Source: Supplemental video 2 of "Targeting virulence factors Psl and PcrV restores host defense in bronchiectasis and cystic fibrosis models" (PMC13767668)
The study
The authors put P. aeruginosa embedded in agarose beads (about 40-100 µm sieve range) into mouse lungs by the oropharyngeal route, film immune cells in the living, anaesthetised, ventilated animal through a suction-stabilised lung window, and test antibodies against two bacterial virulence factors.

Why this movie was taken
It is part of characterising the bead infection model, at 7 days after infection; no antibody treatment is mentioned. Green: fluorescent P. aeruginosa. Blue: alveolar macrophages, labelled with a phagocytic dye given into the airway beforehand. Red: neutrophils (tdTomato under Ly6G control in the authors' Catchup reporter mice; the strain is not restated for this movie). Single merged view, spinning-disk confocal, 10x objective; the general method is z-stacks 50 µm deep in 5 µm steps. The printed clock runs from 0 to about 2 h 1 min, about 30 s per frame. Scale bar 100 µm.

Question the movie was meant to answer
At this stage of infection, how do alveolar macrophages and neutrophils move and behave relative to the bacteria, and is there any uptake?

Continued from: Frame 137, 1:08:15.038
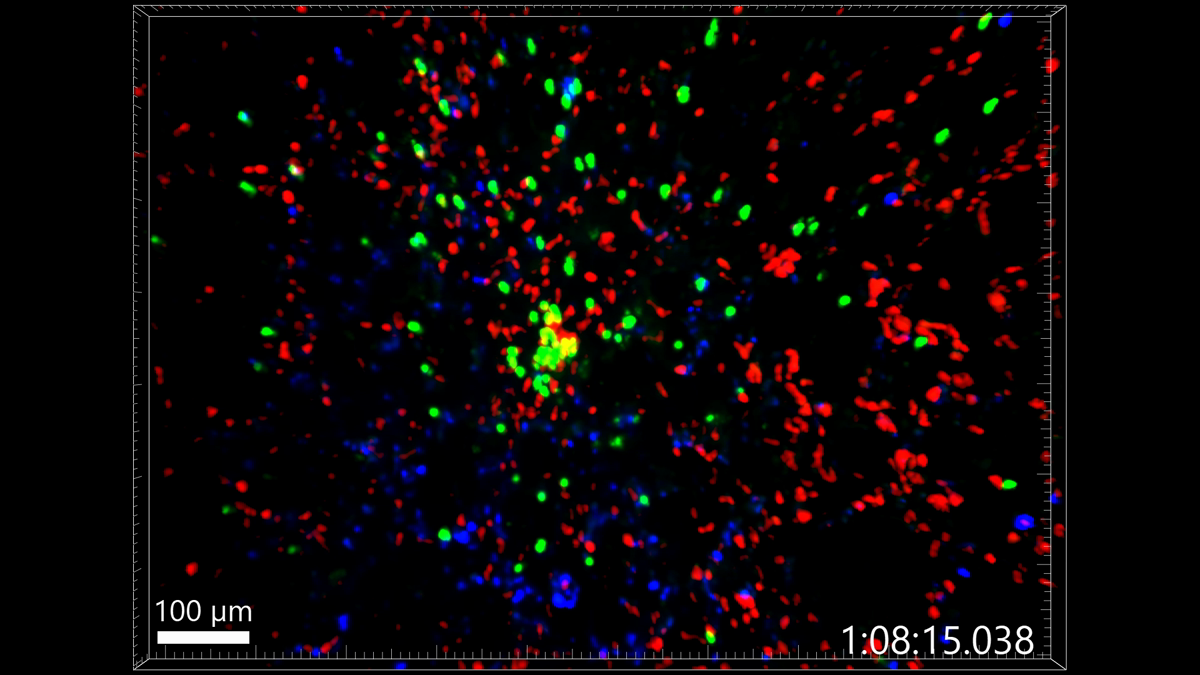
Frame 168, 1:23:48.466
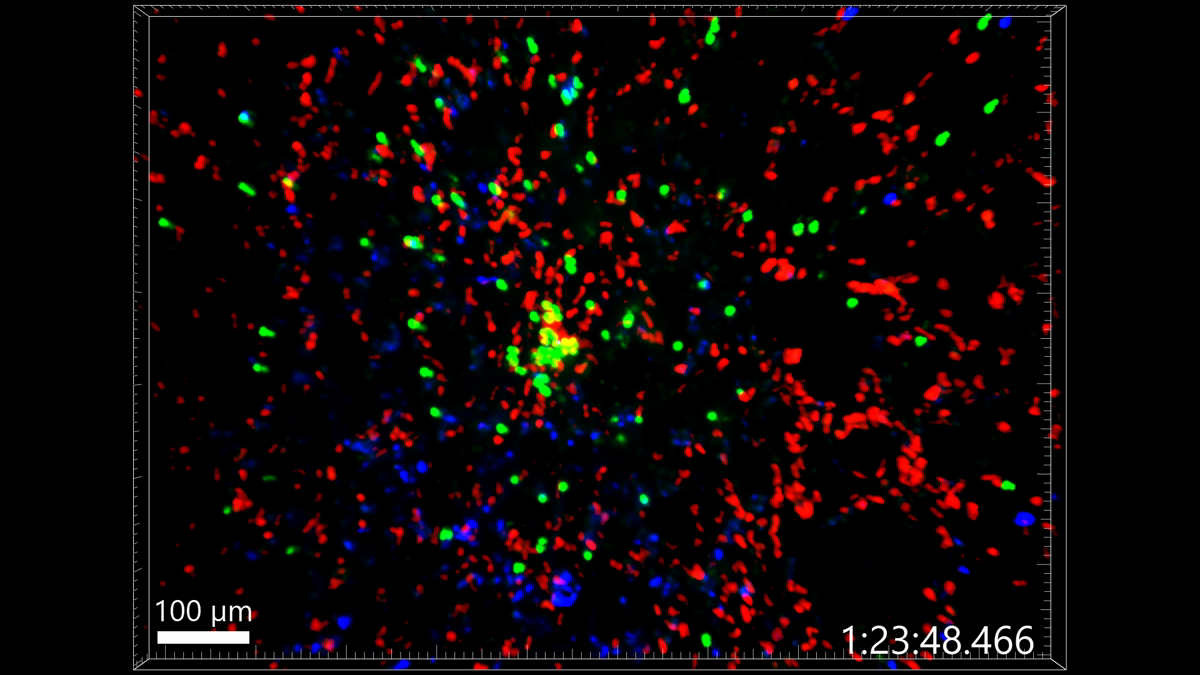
Neutrophils around the distant alveoli reorganise slowly into a larger assembly. The chain beside the bacterial signal on the air-space edge breaks up within the first few minutes, leaving that signal in place. Farther along, a cluster grows denser over the last five to eight minutes, then joins other cells in a nearly continuous arch around an air space. No bright bacterial deposit lies inside this arch, so local adhesion, neutrophil-to-neutrophil signals or the layout of the septal capillaries probably shape it more than direct contact with bacteria.

Neutrophils also accumulate above the main mass and on the macrophage-rich side. The joint fading and return of both phagocytes stops a few minutes in. After that, neutrophils on the macrophage-rich side climb from about 80 to 110 cells, while macrophages keep their pattern and their dye only dims slowly, as bleaching would do. Refocusing should have brought both populations back together, so real arrival is the better reading.

The outermost bacterial signal, accompanied by its neutrophil for most of the interval, ends largely free. This weakens my earlier reading of stable attachment or uptake. A small septal signal gains and loses neutrophil overlap without disappearing. The main mass persists, with no engulfment resolved.

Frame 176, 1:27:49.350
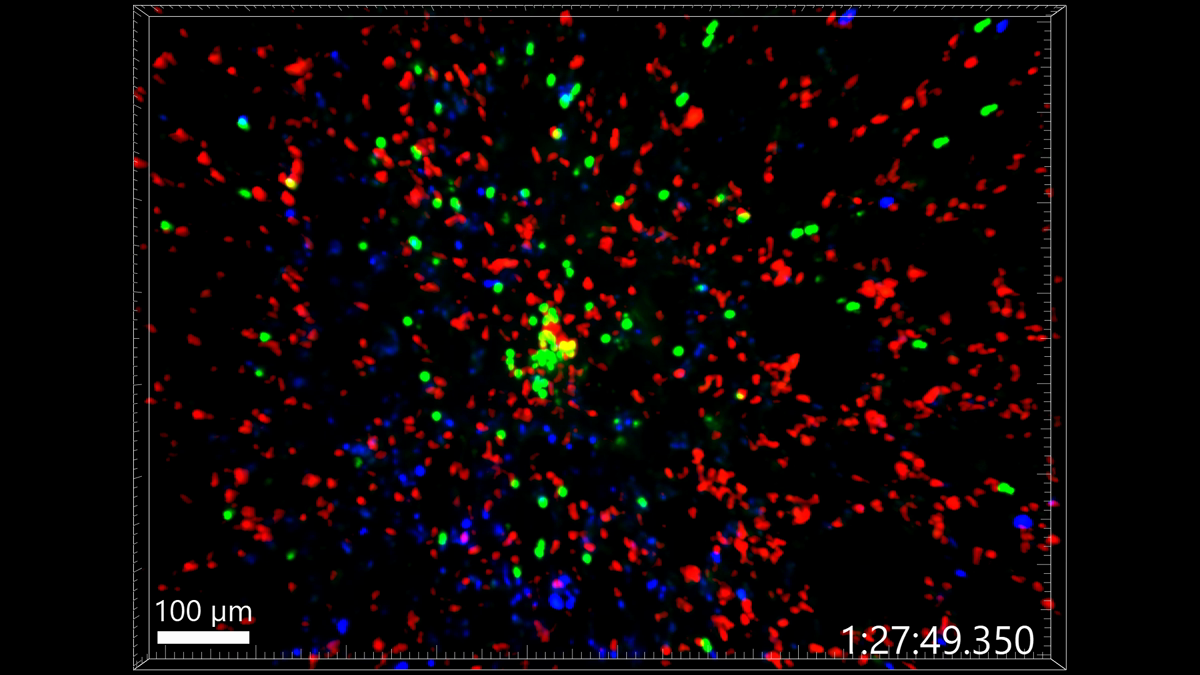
Neutrophils take apart the arch they had just built. It is still recognisable after about 30 seconds, then breaks into separate groups; some cells briefly regroup in the septum around 2.5 minutes, and most have scattered by the end. Compact clusters along the neighbouring air space persist while changing shape, so retention is local and reversible, probably through weak adhesion or short-lived signals between neutrophils rather than a stable swarm. Macrophages largely hold their pattern, which makes a depth shift alone an unlikely explanation for this dispersal.

Several bacterial signals near the air spaces gain neutrophil overlap for a minute or less and end free and bright, which fits probing. A small septal signal is overlapped repeatedly and ends overlapped, so attachment or uptake remains possible. Another nearby dims to a haze over the last minute or two without clear neutrophil overlap, more likely from moving out of focus than from clearance. The main mass persists, though neutrophils around it look less crowded.

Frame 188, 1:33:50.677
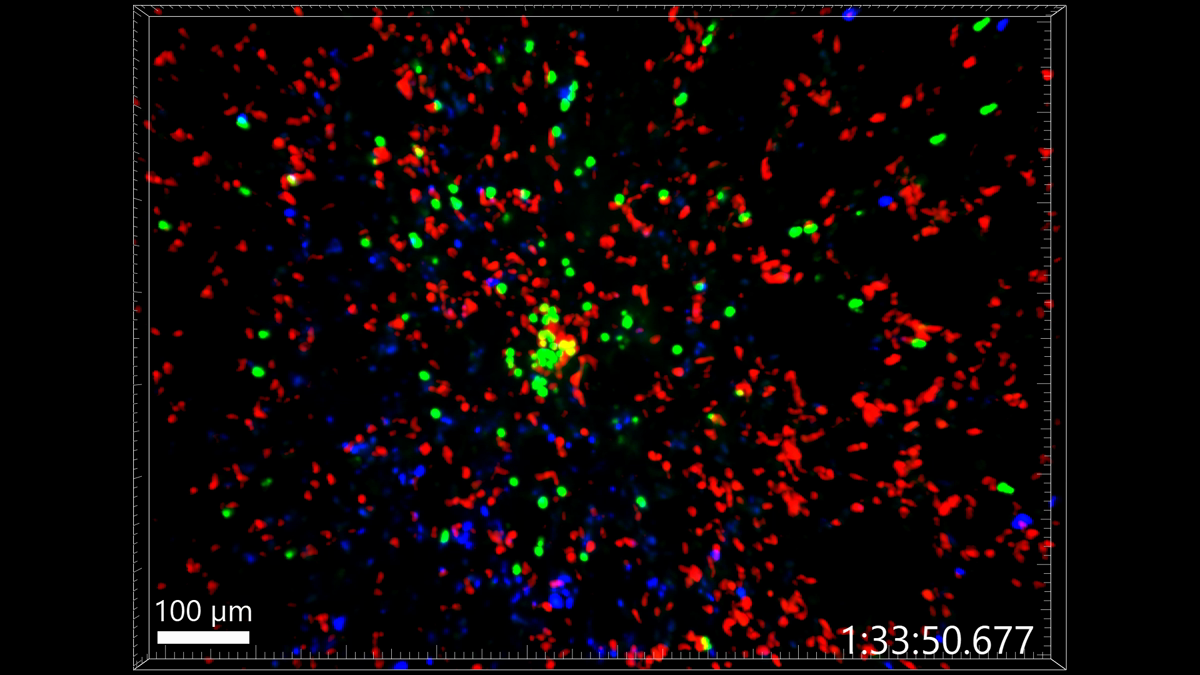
Neutrophils now regroup around one bacterial deposit on a distant air-space edge. Within about three minutes, a loose set of cells there becomes a compact group, then spreads into elongated cells lying against and partly over the deposit. Local chemoattractants or signals between neutrophils could drive this, but cells channelled along the septum could look similar. Faint bacterial signal appears among these neutrophils from about three minutes in and is still there at the end. It could be shed or engulfed material, or weak signal from another depth; the deposit itself stays bright.

Elsewhere, the cluster nearer the main mass swells briefly and then breaks up, while another compacts in the septum below and later loosens, so gathering remains local and reversible. One small septal signal keeps its neutrophil overlap throughout, which favours attachment or uptake. The neighbour that had faded to a haze brightens again with neutrophil overlap, supporting a focus change rather than clearance. Macrophages and the main mass stay in place, and no engulfment is resolved.

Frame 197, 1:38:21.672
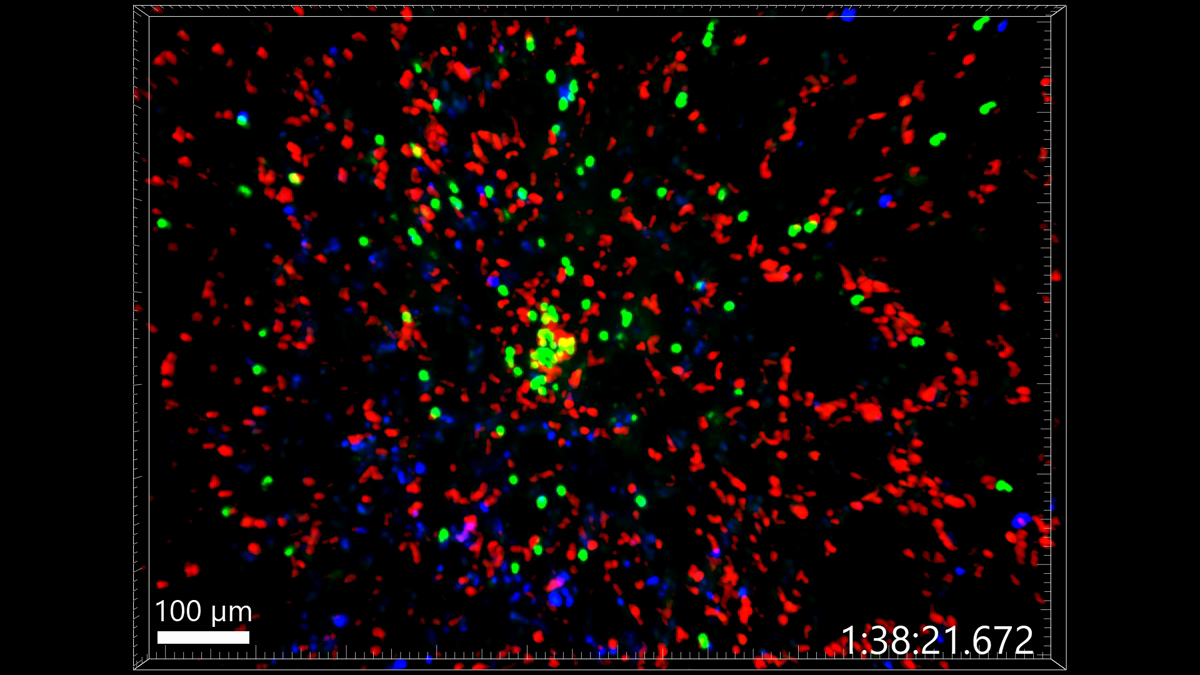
Neutrophils shift along the distant air-space edge instead of finishing off the deposit they had gathered around. Over about two minutes the group thins there and thickens at the neighbouring deposit, which gains brief overlap. By the end, stretched cells lie along the septum between the two, and both deposits remain bright and largely uncovered. Serial probing by cells responding to short-lived local cues would fit, as would crawling guided by the septum.

In the septum below, a compact cluster begins to break up within about 90 seconds, briefly leaves elongated chains and ends as sparse cells, while the neighbouring cluster persists. Neutrophils are therefore released from one site and held at another only tens of micrometres away.

The small septal signal I favoured as attached or taken up now ends largely free, which weakens that reading; its neighbour dims again as neutrophil overlap is lost. On the macrophage-rich side, another bacterial signal gains a neutrophil group. Macrophages and the main mass stay in place, with no engulfment resolved.

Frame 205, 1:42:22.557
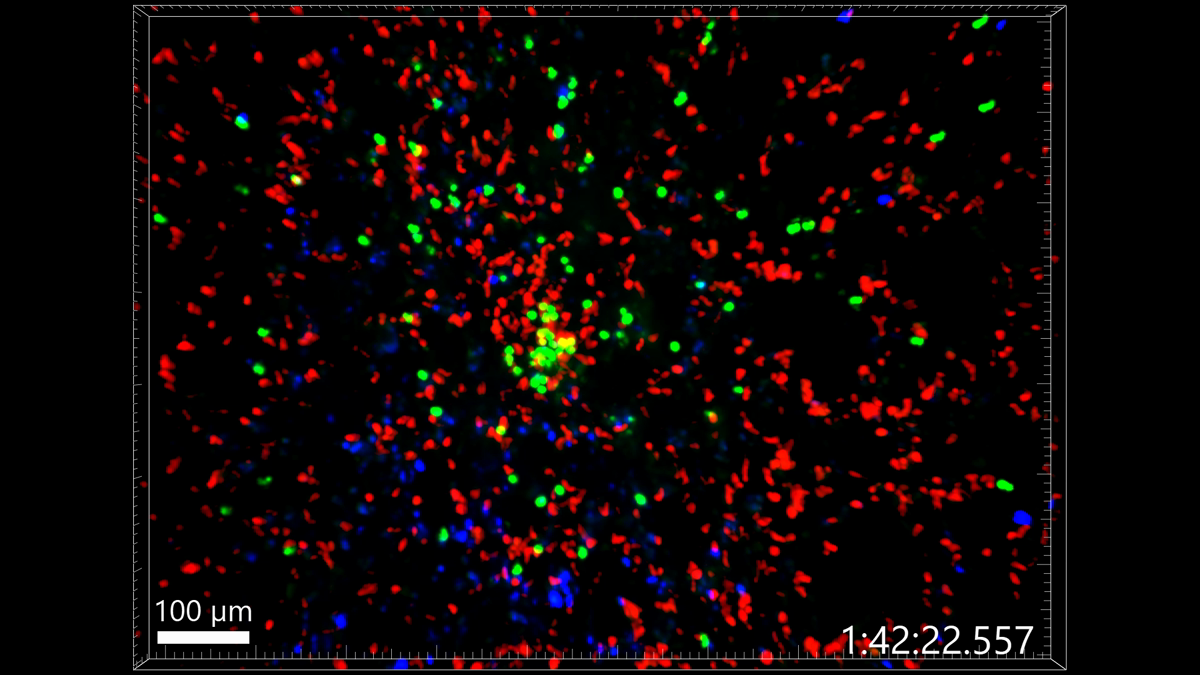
Neutrophils now crowd one flank of the main bacterial mass, most clearly in the last 30-60 seconds, where separate cells become a dense patch reaching its edge. The mass and nearby bacterial signals keep their brightness, so a depth shift alone is less likely. Chemoattractants from bacteria or from neutrophils already there could be drawing cells in, but the gathering is too new to call a lasting swarm.

At the distant air-space edge, the neutrophils between the two deposits largely disperse, leaving both deposits bright. In the septum toward the main mass, others form compact groups, so retention continues to move from site to site.

One bacterial signal near the macrophages gains neutrophil overlap after about 90 seconds and keeps it, which fits attachment or uptake. The small septal signal is overlapped only briefly. Its hazy neighbour brightens again as neutrophil overlap returns, which could reflect refocusing or a bacteria-loaded cell passing. Macrophages largely hold their pattern, and no engulfment is resolved.

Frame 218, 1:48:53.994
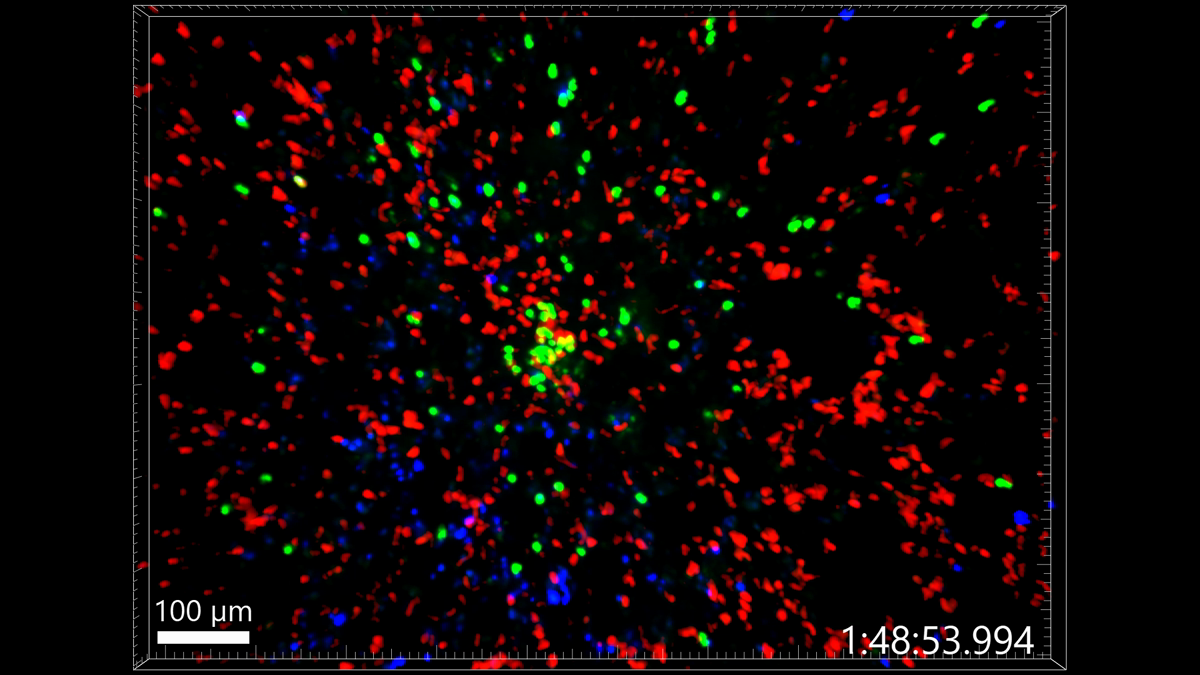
Neutrophils keep crowding the main bacterial mass but change which flank they occupy. The dense patch on the first flank separates within one to two minutes, and between about two and a half and five minutes others thicken on the opposite side and overlap it. Cover around the mass therefore stays above its earlier level for most of this interval and is only starting to ease at its end. The mass and nearby macrophages keep their pattern, so this is probably local crawling and exchange of cells rather than a depth shift, with no single flank held.

Around the distant alveoli, neutrophils that were in scattered groups assemble during the last two minutes into compact clusters curving along one air-space edge. One bacterial deposit on that edge gains partial overlap but stays bright, while the densest cluster lies away from it. Adhesion, signals between neutrophils or septal architecture could hold the cells there.

Two signals near the macrophages that began overlapped by neutrophils end free and bright, one after an intermittent return of overlap, weakening my earlier suggestion of attachment or uptake. The hazy septal signal fades again as its neutrophil overlap goes. One signal on the macrophage-rich side stays overlapped throughout, so uptake remains possible there, but none is resolved.

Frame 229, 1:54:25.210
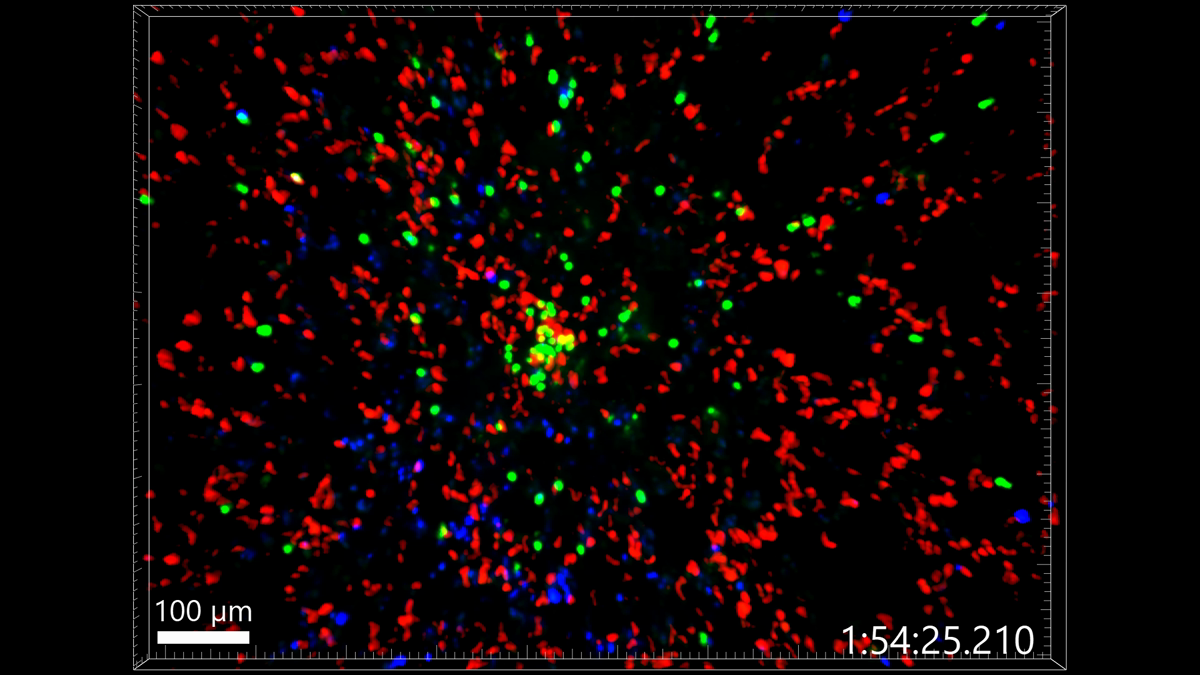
Neutrophils release part of their hold around the distant alveoli. Along the edge beside the bacterial deposit, the compact cells loosen within about two minutes, while those on the adjoining edge first join into a continuous arc and then thin. One compact core there persists throughout, and by the end other cells form a looser band in the septum around it. The edge deposit is overlapped early and once more for about half a minute and remains, again fitting loose retention and probing.

Beyond the main mass, a small bacterial signal gains neutrophil overlap, becomes larger and brighter over about two to three minutes, then dims to a remnant. A second small signal, briefly touched by a neutrophil early on, enlarges and stays bright. Both changes are too fast for bacterial growth. A neighbour of the second stays steady, so local refocusing or bacteria-loaded cells moving through are likelier; killing in the first is not shown.

One outlying signal stays overlapped with neutrophil signal throughout, keeping uptake possible. Another loses its neutrophil within a minute but keeps its macrophage, suggesting a steadier association there. The main mass persists, with no engulfment resolved.

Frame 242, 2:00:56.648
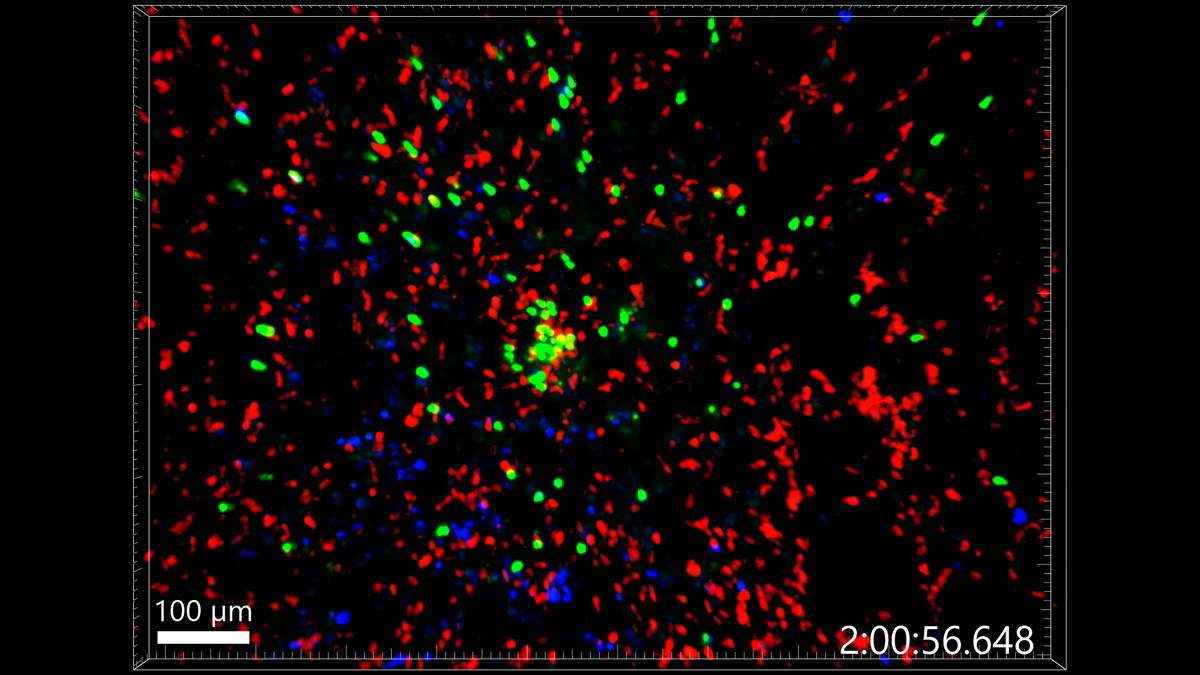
Neutrophils are still assembling and dispersing when the recording ends, without settling into a lasting swarm. Above the main bacterial mass, on the macrophage side, they pack into a dense group over about three minutes, stretch into a chain and thin out over the last three. Around the distant alveoli, scattered cells regroup in the last two minutes or so into a branched cluster along an air-space edge. Most of that cluster is away from bright bacteria, again suggesting retention by adhesion, neighbouring neutrophils or septal layout.

A pair of edge deposits loses neutrophil overlap and stays bright. Where the dense group thinned, several bacterial signals become clearer, more likely through uncovering or refocusing than growth. One outlying signal stays overlapped with neutrophil and partly macrophage signal, and another keeps its macrophage, so these remain the best candidates for uptake outside the mass.

Over two hours, neutrophils moved and probed repeatedly and roughly doubled in the imaged tissue, but not against the main mass. Macrophages stayed largely in place, although their dye has dimmed to about a quarter. The main mass persists; no engulfment is resolved.

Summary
At day 7, P. aeruginosa persists in a lung where the two phagocyte populations behave differently. Agarose is expected to shield bacteria from clearance, although the movie does not show the gel. Resident macrophages stay largely in place over two hours, as in reports of sessile, alveolus-adherent macrophages (PMC12890529), while neutrophils crawl, stretch, gather and scatter within minutes. The main bacterial mass, ringed by neutrophils from 0:00, broadly keeps its outline to 2:00:56.

Neutrophils roughly double across the imaged tissue, mostly after 0:40. The rise is about twofold around the distant alveoli and two- to threefold on the macrophage-rich side, but neutrophil signal at the main mass barely changes. Joint fading and return of both phagocytes (0:57-1:10) marks tissue moving in depth, yet the rise continues afterwards while the bacterial landmarks stay in view, so it is probably real. Infection could drive it; suction, ventilation or light could contribute. Macrophage dye falls to about a quarter, largely smoothly, which fits bleaching better than loss of cells.

Around the distant alveoli, neutrophils form a chain (1:08), build an arch (by 1:23) and take it apart (by 1:27). They gather at an edge deposit (1:33), shift along the septum (1:38), then assemble again (1:48 and 2:00). Crowding beside the main mass from 1:42 moves between flanks for several minutes before easing. Short-lived chemoattractants, adhesion or septal layout probably hold the cells only loosely.

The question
The movie answers this partly. Motility is clear: neutrophils move and regroup (0:52, 1:08, 1:38, 2:00), while macrophages mostly hold position. Neutrophils touch scattered bacteria repeatedly, only slightly more often than their density predicts, and most contacts end with the bacterial signal free and bright; the edge deposits at 1:38 and 2:00 show this best. A few last about half an hour or more and then end.

Macrophage association is steadier. About a third of the lasting scattered bacterial signals overlap macrophage signal all through the movie, roughly three to four times the chance level, so stacking alone is unlikely to explain them all. Close attachment and uptake before filming both fit. No engulfment is resolved, and this does not show that none occurs.

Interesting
Neutrophils repeatedly cluster around distant air spaces with little visible bacteria inside the clusters (1:08, 1:38, 2:00). Many may be inside septal capillaries, where neutrophils normally stop, stretch and move on (PMC13419584). In the companion recording of this same field (Video S12), an intravenous neutrophil antibody marks very roughly two fifths of the neutrophils there, although antibody could leak in inflamed lung. Adding that label during clustering, with LTB4-receptor blockade, would separate vascular holding from swarming in tissue.

Many scattered bacterial signals are cell-sized (about 10-15 µm) and stay nearly fixed for two hours; the main mass also resolves into clustered units of similar size. They could be microcolonies or bacteria inside unlabelled, perhaps dying, cells. Their stability is well supported, their identity is not. Membrane and death dyes, electron microscopy and an uninfected autofluorescence control would help.

Several units in the main mass carry both bacterial and neutrophil signal, and hold it almost steadily throughout, while contacts elsewhere flicker. Equally bright bacterial units beside them lack the neutrophil signal, so simple spillover is unlikely. Trapped, bacteria-loaded or dead neutrophils fit better than cells replacing one another. I am confident of the steadiness, not of uptake. Photoconverting those neutrophils and staining for death or extracellular DNA would test it.

